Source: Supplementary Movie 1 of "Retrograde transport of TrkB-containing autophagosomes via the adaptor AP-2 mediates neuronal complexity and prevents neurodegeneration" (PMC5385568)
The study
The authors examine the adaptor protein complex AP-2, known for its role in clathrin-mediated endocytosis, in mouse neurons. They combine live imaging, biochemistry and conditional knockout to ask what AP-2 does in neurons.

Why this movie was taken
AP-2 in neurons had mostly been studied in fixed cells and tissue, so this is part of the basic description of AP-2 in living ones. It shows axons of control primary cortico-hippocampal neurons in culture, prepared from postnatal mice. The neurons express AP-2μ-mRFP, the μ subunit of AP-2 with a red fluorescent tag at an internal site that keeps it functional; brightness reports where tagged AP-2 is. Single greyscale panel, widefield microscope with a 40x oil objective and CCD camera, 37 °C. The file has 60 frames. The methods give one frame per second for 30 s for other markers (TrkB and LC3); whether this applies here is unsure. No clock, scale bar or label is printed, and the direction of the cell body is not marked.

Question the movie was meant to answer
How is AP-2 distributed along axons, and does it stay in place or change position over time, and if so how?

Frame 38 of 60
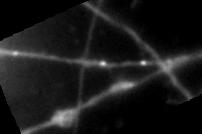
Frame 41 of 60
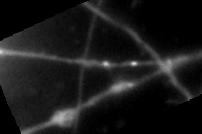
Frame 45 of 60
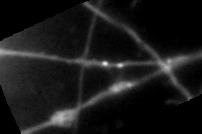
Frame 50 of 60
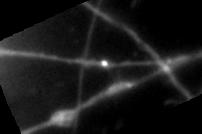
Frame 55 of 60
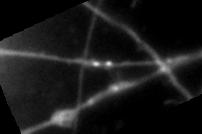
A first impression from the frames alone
A second AP-2 carrier moves into the stopping site just vacated by the first. Seen: one carrier crosses the swelling, halts at its far end (about frames 44-48) and leaves by about frame 51. The spot that had held the near end since frame 1 then moves across (frames 51-55) and nearly stalls at almost the same far-end place (frames 56-60), while the first carrier runs ahead. The notes describe the departure and the following move, but not that the same site is reoccupied. Inference: the swelling may have two discrete holding sites, used in sequence, and departure of the first carrier may free the second, as in a queue. A shared microtubule end, an actin patch or a presynaptic docking site could do this. Coincidence, or the narrowing of the swelling itself, could also explain it.

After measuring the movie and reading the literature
Two axonal carriers slow at one swelling's exit
In one nerve-fibre swelling (one pair of carriers), a moving spot of AP-2 passes a parked spot, creeps to the far end and leaves, and one to two frames later the parked spot follows and slows about 4 pixels further on; a single pair cannot show that the first departure released the second.

The queue idea cannot be tested here: there is one pair of carriers in one swelling, and the needed comparison of release times across many pairs is impossible. The weak comparators available do not support it.

Axonal carriers of AP-2, which the source paper links to autophagosomes, run along axons and often rest at synapses. The first reader saw a second carrier apparently take the stopping place just left by a first, and proposed two holding sites used in turn.

The sequence is real. A parked spot sits still for about 50 frames at the entry end of the swelling. Another spot arrives, passes it at about frame 36, slows, and leaves at frames 49-50. One to two frames later the parked spot crosses the swelling and slows near the exit. Drift near the swelling is at most 0.1 px.

The 'same site' is only partly right. Neither carrier halts: both creep, at 0.67 and 0.55 px per frame. The first crept from 61 to 67 px; the second ran through that stretch and slowed at 68-70 px, where the first had got away. The five-frame means differ by 3.9 px with no overlap, just under the optical blur. In 2 of 2 carriers, then, motion slows in the exit stretch; the cause is untested. The movie ends before the second carrier leaves.

The short lag is the most interesting feature, and it counts against my reading of independence. A uniformly timed departure would fall within two frames about 8% of the time, but the coincidence was chosen afterwards. Other measurements cut both ways: the parked spot had edged forward 1 px before the first left, and a contrast jump at frames 48-49 falls just before that departure. In the other axon 0 of 3 passages gave prompt co-directional release, and in the TrkB movie a parked carrier stays after being overtaken. None of these includes a downstream departure, so they are weak tests.

The paper shows this field, but its last panel precedes the second carrier's crossing and its kymograph is of the other axon. It reports stationary AP-2 at active zones. Repeated pausing of successive vesicles at fixed axonal places is already used to locate microtubule ends, and related carriers stop at boutons.

I read this as two carriers slowing, probably independently, at the exit of one swelling: a new example of a known behaviour. What would be new is the linked timing, seen once. Many swellings, shuffled pairs, and microtubule and active-zone markers would decide it.

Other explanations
1) Queue, the first carrier's exit frees the second (about 0.10). For: order and 1-2 frame lag (1 of 1 pair). Against: about 18 px (about 2 µm) between them; resident had already shifted 1 px before the exit; 0 of 3 weak comparators in the other axon.
2) Shared trigger, e.g. local activity or a tug on a common track (about 0.15). For: near-simultaneous departure. Against: no readout; contrast jumps at f43-44 and f48-49 overlap the key moments.
3) One discrete site reused, such as a microtubule end or docking patch (about 0.15). For: the zones meet within one blur width, and the second ends (70.2 px) where the first escaped (69-72 px). Against: no overlap of the five-frame windows; the second ran through the first's slow positions; both creep.
4) Identity swap at the f36-37 merge (about 0.05). Against: the stationary spot keeps position and width (sigma about 1.9), the mover is broader (2.2 before, 2.5-2.9 after) and keeps moving. It would not alter the site question.
5) Drift or focus artefact making the motion: rejected.

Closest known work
Nearest: PMC7873188 (opened, passages): in C. elegans axons many synaptic vesicle precursors pause at, or traverse, the same places, taken as microtubule ends. Same: successive cargos pausing at one axonal place. Differs: other cargo and animal; it excludes sites with an already stalled vesicle. Left as new here: only the order and short lag of one AP-2 pair in one swelling.
PMC6884526 (opened, passages): TrkB/LC3/SIPA1L2 amphisomes stop preferentially at active boutons with regulated dwell times; no pairwise order in the passages read.
PMC5385568 (source, opened): stationary AP-2 at active zones.
PMC6823667 (review, opened, passages): stalled cargo and actin-rich regions impede other cargo; cites Sood 2018, not opened.
PMC10645962 (opened, passages): traffic jams and tandem or collective cargo motion in cells.
PMC9718525 (not opened): organelle transport in vivo with a synapse marker.

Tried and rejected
Upper-axon path misplaced in a check, redone in a check. 2D Gaussian fits hit the width bound for the first carrier; 1D fits and peaks used instead. 1D fits in f35 and f38-39 are unreliable where spots overlap. I looked for an earlier third carrier reaching the swelling: a faint spot appears near 35 px in f11-16 and shifts to about 45 px by f19-22, but its peak (4-15) is close to quiet-frame values (up to 8) and overlaps the f20-23 brightness rise, so it is not counted either way. Movies 1 and 2 share size and length but are different recordings. Drift, repeated frames and saturation rejected as causes.

